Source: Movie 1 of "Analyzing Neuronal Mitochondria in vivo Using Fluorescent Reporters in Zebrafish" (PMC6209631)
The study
A methods paper in which the authors use fluorescent reporters in live zebrafish embryos and larvae to study mitochondrial transport, lifetime, health and function in sensory neurons of the posterior lateral line (pLL).

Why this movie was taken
It is an example of the raw recordings used for transport analysis, and accompanies Figure 1. One pLL axon in an intact animal expresses TagRFP targeted to mitochondria (grey/white here), from a mosaically expressed neurod-promoter plasmid injected at the one-cell stage; no mutation or drug treatment is mentioned. The axon outline itself is not labelled. Single panel, with the cell body side to the left and the axon terminal side to the right. Confocal imaging in a single z-plane; the methods give three to five frames per second. The printed clock runs from 00:00 to 02:29 (read as min:s) over 500 frames. Scale bar 10 µm. The age is not stated for this movie; the related figure shows a 5-day-old larva.

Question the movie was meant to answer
What do individual mitochondria in a single axon do over a few minutes, in terms of position, direction, speed and size?

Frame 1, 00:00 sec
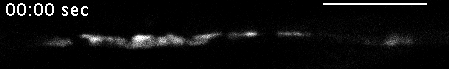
The mitochondria of a single posterior lateral line sensory axon are spread unevenly along a stretch of roughly 40 µm, between the cell body side and the terminal side. TagRFP fills only the mitochondria, so their line-up traces the path of an axon whose membrane is unseen. This neuron carries hair-cell signals from the skin to the brain, and its distant branches need local ATP and calcium buffering. In axons generally, microtubules point their plus ends toward the terminal; kinesin-1, linked through Miro and TRAK adaptors, carries mitochondria outward, and dynein carries them back. Many others stay docked, probably held by anchors or by opposed motors. The recording asks which of these organelles move, which way, how fast and at what size.

At the start, mitochondria crowd into a nearly continuous chain about 13 µm long on the cell body side, with a brighter, thicker region where several probably overlap. Diffraction blurs their borders, so I can't count them or tell touching from fused. Toward the terminal, two slender mitochondria about 3 µm long lie separately, then a nearly empty stretch, then a fainter, blurred one, perhaps slightly out of the focal plane. One frame cannot separate docked from travelling mitochondria; the sparse stretches are where a traveller should be easiest to follow.

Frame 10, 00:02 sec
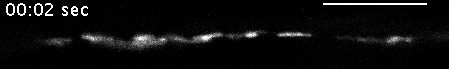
Most of these mitochondria are stationary over the first two to three seconds, but one is already travelling toward the terminal, probably pulled by kinesin-1. In axons generally, motor-driven mitochondria cover about 0.5-1 µm per second, so a traveller should have shifted by 1-2 µm. The two slender mitochondria on the terminal side keep their places, as does the bright core of the mitochondrion farthest toward the terminal, which fits docking or a pause; a few seconds cannot separate these.

The stretch I called nearly empty contains that traveller, dim and thin. Its trailing end pulls away from the second slender mitochondrion and advances about 1.6 µm, near 0.6 µm per second, without reversing. A simple change of focus should not clear the track so steadily behind it.

The crowded chain holds its overall position, although one segment just terminal-side of its brightest cluster becomes thinner and dimmer. A mitochondrion sliding out of the overlap could do this, but so could a slight tilt of the axon through the single focal plane, and brightness flickers elsewhere too. A faint tip now reaches terminal-ward from the nearer slender mitochondrion, possibly the start of another movement.

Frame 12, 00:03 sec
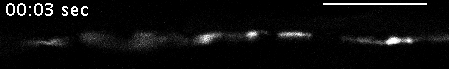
Most mitochondria stay in place over this roughly half-second while the axon's depth within the living tissue probably shifts. The crowded chain dims and broadens without any part sliding away, while the mitochondrion farthest toward the terminal sharpens and brightens in place. Loss of focus explains this better than lost TagRFP or mitochondrial swelling, since spreading and dimming occur together. Regions on both sides of the chain sharpen as it blurs, so the axon probably bends or undulates in depth rather than tilting as a rigid line. Slight body movement, pulsation or drift could do this. This also favours focus over an exit from the chain as the cause of its earlier thinning.

Transport continues through the flexing. The dim traveller in the sparse stretch is now sharper, and its trailing end is about 0.4 µm farther toward the terminal, with an empty track behind it even in good focus. The faint tip at the nearer slender mitochondrion also extends by about 0.4 µm, which fits a second mitochondrion setting out, although sharper focus may help reveal it.

The mitochondrion closest to the cell body shifts its bright part about 0.5 µm cell-body-ward, a plausible dynein-driven speed, but refocusing onto another portion could mimic this.

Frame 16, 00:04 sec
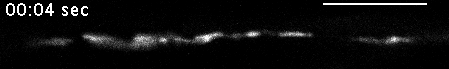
Two small mitochondria keep moving toward the terminal, probably on kinesin-1, while most others stay put and the chain returns toward the focal plane. One extends from the nearer slender mitochondrion across most of the gap to the second, advancing nearly 1 µm in about a second. The other, in the sparse stretch, draws its trailing end another 0.7 µm toward the farthest mitochondrion. The apparent shortening of that farthest signal is therefore mostly the traveller moving in, though its end also dims.

The chain's blurred part sharpens and brightens progressively as the farthest mitochondrion dims without moving its bright core. This reversal supports an axon flexing in depth with the living tissue, and argues against TagRFP loss or swelling followed by recovery.

The returning focus resolves a small, round mitochondrion beside the thick cluster on its terminal side. It brightens at a fixed position, so neither arrival nor fission is needed to explain it; a hidden thin connection remains possible. My candidate dynein-driven traveller now looks doubtful: the bright part of the mitochondrion nearest the cell body drifts back terminal-ward by about 0.5 µm as its other end fades, which fits changing focus better than transport.

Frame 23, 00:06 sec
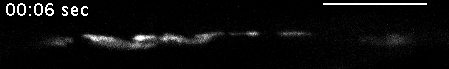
The crowded chain is at least partly made of mitochondria lying side by side, and none of its members visibly travels over these two seconds. As the cluster comes into focus, it separates into a short, bright mitochondrion about 2 µm long and a longer strand running alongside it toward the cell body. The gap between them sharpens gradually while their ends stay put, so this is better explained by resolved overlap than by fission. The long strand could still be several mitochondria end to end.

The small round mitochondrion I described now looks more like one end of a body about 2 µm long, since the signal beside it fills in without the spot moving; an overlapping neighbour could do the same.

Terminal-ward traffic continues beyond the chain. The small mitochondrion between the two slender ones, little over 1 µm long, leaves the first completely and is lost against the second, emptying the gap. The traveller in the sparse stretch gains another 1 µm and joins the farthest mitochondrion's tail; contact, overlap and fusion look alike. The slender mitochondria thin and dim only at the end, keeping their length and position, too brief to suggest constriction. The farthest signal fades as the axon flexes in depth.

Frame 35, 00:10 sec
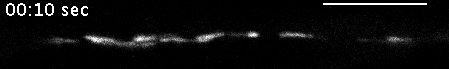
The docked mitochondria all hold their places for another four seconds, and the axon around them keeps flexing in depth. A continuously motor-driven mitochondrion would have covered about 2-4 µm, yet both slender mitochondria and the bright core of the farthest one stay put. Ten seconds without net travel favours docking over brief pauses. The small traveller hidden against the second slender mitochondrion has probably kept moving: a faint tip emerges on its terminal side at about 00:10, some 4 µm on after four to five seconds, a plausible kinesin-1 speed.

The chain's terminal-side end now stands out as a body about 2-3 µm long, joined to its neighbour by a thin, dim bridge. The bridge thins, refills, then thins again while the bodies on either side barely move. Fission should not reverse so quickly, so the bridge is probably a narrow tubule or two touching tips passing through focus.

The farthest mitochondrion sharpens, blurs and sharpens again within about three seconds, suggesting rhythmic tissue movement. Heartbeat is one possible cause, undersampled at this frame rate. Faint signal beyond it may be another, out-of-focus mitochondrion; it shows no clear advance.

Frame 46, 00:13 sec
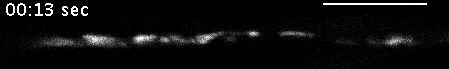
A mitochondrion in the crowded chain now appears to travel toward the cell body, probably carried by dynein along the axon's microtubules. The terminal-side end of the long strand retreats about 2.5-3 µm in under three seconds, roughly 1 µm per second, exposing the short, bright mitochondrion it ran beside. That neighbour stays put and in focus, and the retreat never reverses, so flexing in depth explains it poorly. Signal also fills the gap on the cell body side, as if the traveller were sliding past a stationary mitochondrion, although blur contributes there. The strand is therefore probably at least two mitochondria, which corrects my reading of this part of the chain as simply docked.

In the sparse stretch, a faint mitochondrion advances terminal-ward by nearly 2 µm, at a plausible kinesin-1 speed. Another dim spot emerges beside the thin bridge, too briefly for me to judge its direction. Both slender mitochondria remain docked, so transport is selective within one axon.

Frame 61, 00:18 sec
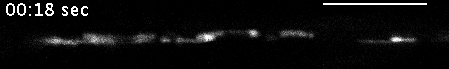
The small, dim mitochondrion beside the thin bridge is travelling toward the terminal, probably pulled by kinesin-1 along microtubules. It covers nearly 4 µm in about five seconds, roughly 0.8-0.9 µm per second, never reversing. It slides past the bright body at the bridge's terminal-side end, which does not move, and emerges into the gap before the next slender mitochondrion. Docked mitochondria therefore do not block this track, and focus alone could not produce such steady progress past fixed neighbours.

The faint mitochondrion in the sparse stretch also keeps advancing, by about 2 µm. It nearly stalls at first, then speeds up and reaches the farthest mitochondrion's cell-body-side tail. Their signals now join, but this could be contact or overlap rather than fusion.

The suspected dynein-driven traveller is harder to follow: its trailing end retreats only about 1 µm more, so it may have slowed. The short mitochondrion it exposed blurs in place, consistent with continued flexing.

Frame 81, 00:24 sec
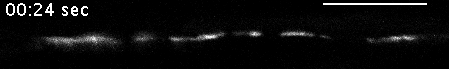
The dim kinesin-type traveller passes the second slender mitochondrion and keeps going toward the terminal. It reaches that organelle's cell-body-side end almost at once, is hidden against its brighter signal for several seconds, then emerges as a thin tail that separates on the far side. That is about 5 µm in six seconds, close to its earlier 0.9 µm per second, so it probably neither stopped nor fused. The slender mitochondrion stays put, showing again that a docked mitochondrion leaves room on the axon's microtubules for traffic.

Within the chain, a small round mitochondrion creeps about 0.5-0.7 µm terminal-ward and meets its larger neighbour. The gap stays closed through later focus changes, favouring real movement; contact and fusion remain indistinguishable.

The mitochondrion that reached the farthest one has probably slowed: the trailing end of their joined signal advances less than 1 µm. I cannot follow the suspected dynein-driven traveller through the blurred cluster.

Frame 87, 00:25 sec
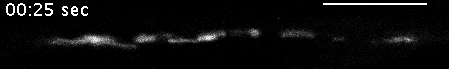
A thin mitochondrion is probably leaving the crowded cluster toward the terminal, pulled by kinesin-1. Its tip extends about 1.3 µm beyond the cluster in just under two seconds, roughly 0.7 µm per second, advancing in every frame without reversing. The neighbouring mitochondria keep their places, so flexing in depth is unlikely to explain all of it, although the cluster is also sharpening. Its trailing end stays hidden in the overlap, so I can't yet tell a whole travelling organelle from a tubule being drawn out of a stationary one.

The dim traveller has now fully cleared the second slender mitochondrion and moves another 1.2 µm or so into the sparse stretch, at a similar or slightly slower speed. Coming away as a separate body supports passing rather than fusion.

Faint signal also appears between the chain's two bright bodies, too briefly to say whether something has moved there or come into focus. The slender and farthest mitochondria dim in place, as the axon keeps flexing.

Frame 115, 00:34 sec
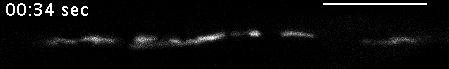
The thin mitochondrion leaving the crowded cluster now behaves as a whole travelling organelle, probably hauled by kinesin-1. Its leading end first slides alongside the short, stationary mitochondrion next to the cluster. Between about 31 and 34 seconds its trailing end also pulls terminal-ward by about 2 µm, near 0.7 µm per second, opening a clear gap behind it. A tubule drawn from a fixed mitochondrion should have stayed attached, so this answers the question I left open, although an earlier separation hidden in the overlap can't be excluded. The cluster it leaves is thinner, as expected, though focus may contribute. Its leading end is now lost against other chain members.

The dim traveller slows to roughly 0.3-0.4 µm per second in the sparse stretch, then meets the farthest mitochondrion's cell-body-side tail. Their joined signal could be contact, overlap or fusion. Both slender mitochondria remain docked throughout.

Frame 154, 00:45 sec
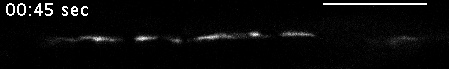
The thin kinesin-type traveller clears the stationary organelles one after another, while they stay docked. Its trailing end slips past the short mitochondrion by about 38 seconds and past the small round one by about 42, roughly 6 µm in eight seconds, or about 0.7 µm per second, matching its earlier speed. It leaves a gap on each side of the small round mitochondrion.

The traveller probably now runs alongside the larger body farther along the chain. Signal there lengthens terminal-ward, fills the bridge to the first slender mitochondrion, and ends as a faint tip beyond that organelle, though dim overlap leaves the leading end uncertain.

The reopened gap beside the small round mitochondrion argues against the fusion I left open earlier; contact or the passing traveller better explains the closure. The slender mitochondria hold position, and the farthest signal dims without clear advance, probably leaving focus, so whether the organelles that met there fused remains unresolved.

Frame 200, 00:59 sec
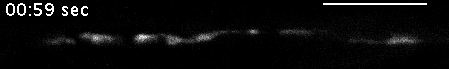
The thin kinesin-type traveller clears the first slender mitochondrion and reaches the second, while both stay docked. From about 50 to 55 seconds its trailing end advances roughly 3 µm, close to its earlier 0.7 µm per second, leaving a gap beyond the first. Another dim mitochondrion runs ahead of it: signal emerges beyond the second slender one at about 47-48 seconds, separates from it by 51, and crosses the sparse stretch to the farthest mitochondrion's tail by about 54, again near 0.7 µm per second. The traveller is still alongside the first slender mitochondrion then, so these are probably two organelles in line. A second faint tip, probably the traveller's own, then appears beyond the second slender mitochondrion and lingers.

Cell-body-ward transport probably occurs too: the larger body's near end creeps toward the small round mitochondrion, and by 55 seconds a strand overlaps it. The strand advances about 2 µm in seven to nine seconds, so dynein may be drawing out a slower mitochondrion or a tubule. The layered signal looks more like overlap than fusion.

The farthest mitochondrion's tail also lengthens cell-body-ward, then wavers. The newly arrived organelle, one departing, or returning focus could each explain it.

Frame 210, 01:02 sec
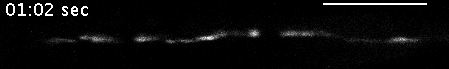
The strand overlapping the small round mitochondrion withdraws terminal-ward, so its cell-body-ward advance has probably reversed. At about 01:00 the two lie one over the other. Over the next 1-2 seconds the strand's near end recedes roughly 1 µm, while the small round mitochondrion shifts about 0.5 µm cell-body-ward and stands out as a separate short body. The gap persists at about 01:01 through both blurred and sharper views, though it narrows again by 01:02, so focus alone explains it poorly. Separation in opposite directions supports overlap rather than fusion. A mitochondrion pulled by opposing kinesin and dynein could back up like this, as could a recoiling tubule; a strand sliding onward out of focus remains possible.

The thin kinesin-type traveller probably pauses: a faint tip protrudes about 1-2 µm beyond the second slender mitochondrion but makes no net advance, where another 2 µm was expected. A very dim, small spot seems to cross the gap between the two slender mitochondria by about 01:01, near 0.8 µm per second, probably another kinesin-type traveller. The other organelles alternately sharpen and blur in place within a second or so, as the axon keeps flexing.

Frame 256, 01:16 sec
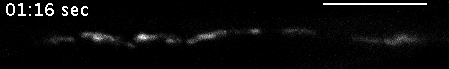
A small mitochondrion joins the terminal-ward traffic, probably pulled by kinesin-1. It can first be picked out against the mitochondrion nearest the cell body at about 01:06. A faint spot then appears at the cell-body-side edge of the docked cluster at about 01:09, the cluster's terminal-side end thickens, and by 01:16 a spot emerges into the gap before the short mitochondrion. These positions fall along one steady path of more than 7 µm at about 0.7 µm per second, like the earlier travellers, so they are probably one organelle.

The thin traveller now probably resumes after its pause and clears the second slender mitochondrion. Its likely trailing end separates at about 01:06, advances roughly 1.6 µm by 01:10, and is then lost in the farthest mitochondrion's tail. A faint streak seems to continue toward that organelle's bright core, but this region is dim and focus may contribute.

The gap beside the small round mitochondrion closes again in the sharp view at 01:12 and reopens in blurred ones, so my reported reversal of the overlapping strand may be partly a focus effect.

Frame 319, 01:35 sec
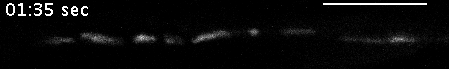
The small mitochondrion that had emerged from the docked cluster keeps travelling toward the terminal, probably pulled by kinesin-1. Within about four seconds it leaves the gap before the short mitochondrion, and a dim spot appears on that organelle's far side, nearly 3 µm on, at about 0.8 µm per second. The vacated gap stays empty through sharp and blurred views, so it was probably a whole organelle rather than a tip. It then passes the small round mitochondrion, brightens the strand by about 01:23, and reaches the larger body by about 01:25. A dim spot crosses the bridge to the first slender mitochondrion at about 01:31-01:33, probably the same organelle after a slower spell, since the delay fits its speed.

The strand's near end stays against the small round mitochondrion until about 01:32, then clears it by roughly 1 µm. Similarly blurred views show a smaller shift, so focus explains part of it; a paused traveller leaving is another possibility.

The farthest mitochondrion's tail lengthens about 1.3 µm cell-body-ward by 01:22, then stalls. Comparably blurred views agree, which modestly favours slow dynein-driven movement or tubule extension over returning focus. The other organelles remain docked.

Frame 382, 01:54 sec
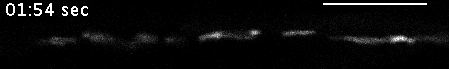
Another small mitochondrion probably travels terminal-ward past the docked cluster, pulled by kinesin-1. Signal briefly bridges the mitochondrion nearest the cell body and the cluster at 01:45. The cluster then thickens (01:48), its terminal-side end brightens (01:51), and by 01:54 a dim spot occupies the gap before the short mitochondrion. If these are one organelle, it covered about 4.5-5 µm in nine seconds, roughly 0.5 µm per second, on the same route as the earlier traveller.

That earlier traveller probably reappears too: a small dim spot leaves the second slender mitochondrion at about 01:42 and reaches the farthest one's tail by 01:48, nearly 5 µm on at about 0.75 µm per second. Its timing fits the spot last seen near the first slender mitochondrion, although it was hidden in between.

The terminal-side end of the larger body advances about 2 µm from 01:38 to 01:48, only about 0.2 µm per second, until it meets the bright spot beyond. It stays there through sharper views, so focus alone is unlikely. A slowly sliding overlapped mitochondrion, perhaps from the withdrawn strand, or an extending tubule could do this; the layered signals favour overlap over fusion.

The second slender mitochondrion and the farthest one brighten in place at the end, probably returning to focus.

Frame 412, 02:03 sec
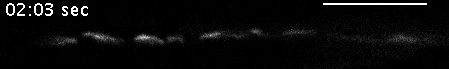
A mitochondrion about 3 µm long now runs toward the cell body, probably hauled by dynein, while another travels terminal-ward. The cell-body-ward one leaves the farthest mitochondrion's tail at about 01:57, forms a thin bridge to the second slender mitochondrion at 01:58, passes it, and enters the gap before the first by 02:02. It covers more than 6 µm in about five seconds, near 1.4 µm per second, faster than the terminal-ward travellers. The bridge is gone by 02:01 because the organelle has moved on, so lasting fusion is unlikely. In axons of this type, losing the dynactin subunit Actr10 strongly reduces cell-body-ward mitochondrial movement (PMC5413347), which fits a dynein-driven run.

The small mitochondrion leaving the docked cluster pauses, then moves past the short mitochondrion, probably as kinesin-1 pulls it. Sharper focus shows an organelle about 2 µm long, nearly still in the gap until about 01:58. Its trailing end clears the gap by 02:01, and by 02:03 its likely leading end extends beyond the short mitochondrion toward the small round one, at roughly 0.7 µm per second. The neighbours stay docked, and the vacated gap is empty in a sharp view, so flexing in depth explains this poorly. The farthest mitochondrion dims and broadens in place, probably leaving focus again.

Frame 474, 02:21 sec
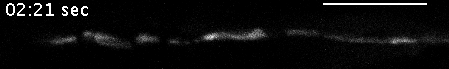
The roughly 3 µm dynein-type mitochondrion keeps running toward the cell body, passing docked organelles and an oncoming traveller. It leaves the gap between the slender mitochondria by about 02:05, slides alongside the first and the larger body, and meets the small terminal-ward mitochondrion near that body's cell-body-side end at about 02:08. Their paths cross: one strand continues past the small round mitochondrion (02:12) and the short one (02:15) to overlap the docked cluster, while dim signal continues terminal-ward along the larger body. A reversal of both is possible, but the unbroken slopes and matching length favour passing. The cell-body-ward organelle averages about 1 µm per second, then slows at the cluster after about 02:17.

A second, longer organelle, about 5 µm, follows it. It appears at the farthest mitochondrion at about 02:06, lengthens the signal cell-body-ward across the sparse stretch by 02:12, passes the second slender mitochondrion, and bridges the gap to the first at 02:17-02:21. Both its ends advance at about 1.1 µm per second and the track empties behind it, so returning focus cannot explain it. The bright spot beyond the larger body then thickens as it arrives. The docked organelles stay put throughout.

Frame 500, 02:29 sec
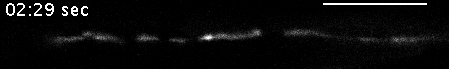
The dynein-type traveller probably continues toward the cell body but has slowed as it passes through the docked cluster. The cluster's terminal-side end retreats roughly 0.7-1 µm by 02:25, then stops. Signal fills the gap before the mitochondrion nearest the cell body and persists in sharper views. Overlap, contact and fusion remain indistinguishable.

The second retrograde organelle also slows after its long run. The thickening at the bright spot beyond the larger body separates into a fixed spot and a layer beside it, whose trailing end recedes cell-body-ward by about 2 µm in seven seconds, near 0.3 µm per second. A faint spot leaves the other way, crossing the gap to the second slender mitochondrion by about 02:26, perhaps the terminal-ward traveller that crossed the first retrograde one. The short, small round and second slender mitochondria keep their places, while the farthest dims without clear movement.

By the end, most recognizable organelles remain near where they began. Over two and a half minutes, others moved past them both ways, terminal-ward often at 0.5-0.9 µm per second and cell-body-ward at about 1 µm per second or faster, with pauses, and no fission or lasting fusion was clearly resolved.

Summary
Mitochondria supply this sensory axon with ATP and calcium buffering. Most stayed docked while others travelled past them, in axons generally pulled by kinesin-1 toward the terminal and by dynein toward the cell body. TagRFP shows the organelles, not the motors, so motor identity is inferred from direction. Terminal-ward traffic was present from the start: two dim mitochondria were already moving at 00:00-00:06. Another passed both slender mitochondria (00:13-00:25), then slowed and met the farthest signal by 00:34. A long, thin one left the crowded chain and passed successive docked organelles (00:25-00:59), pausing later, with a dim one ahead of it. A small one probably crossed nearly the whole field, about 30 µm (01:06-01:48). Another passed the cluster at 01:45-02:03. Cell-body-ward traffic was sparser until late: a suspected run at 00:10-00:13, then two clear ones from the farthest mitochondrion at 01:57-02:17 and 02:06-02:20. Repeated in-place blurring and sharpening probably reflects the axon flexing in depth with living tissue, so brightness says little about mitochondrial health.

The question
The movie answers most of it. Position and direction are clearest: most mitochondria keep their places (compare 00:10, 00:34, 01:16 and 02:29), while others move both ways. Terminal-ward runs averaged about 0.5-0.9 µm per second; the two late cell-body-ward runs were faster, about 1.0-1.4, over roughly 15-20 µm each. Pauses and slower movement around 0.2-0.4 occurred in both directions. Identities are sometimes lost in overlap. Size is weakest: travellers ranged from spots little over 1 µm to bodies of about 3 and 5-6 µm, but diffraction and focus blur widths and ends. The best evidence is 00:13-00:25, 00:31-00:42, 01:13-01:25 and 01:57-02:21. No fission or lasting fusion was resolved; one plane and one label cannot exclude either.

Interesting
1. Travellers repeatedly pass docked mitochondria that do not move, and two oncoming travellers apparently pass each other at 02:08. Separate microtubule tracks, or spare track beside anchored organelles, could allow this. I'm confident of the passing of docked organelles, less of the crossing, and not of the mechanism. Test with photoconvertible mitochondria and a microtubule label, then correlative electron microscopy.

2. Several terminal-ward travellers slow or become lost near the farthest mitochondrion (by 00:34, 00:54, 01:16 and 01:48), and both late cell-body-ward runs emerge from there. It could be a capture or turnaround site, perhaps with high local calcium or anchoring proteins. Confidence is low, because dim signal and focus loss could mimic capture, and the second run may have come from beyond it. Test with fast volumetric imaging, an axonal calcium reporter and calcium-insensitive Miro.

3. The crowded chain at 00:00 becomes separate bodies with gaps by 02:29. Departing organelles may expose a more stable docked set. Confidence is moderate: exits were seen, but refocusing contributes. Test by photoconverting the chain and following its members for an hour, with and without kinesin-1 or dynein disruption.

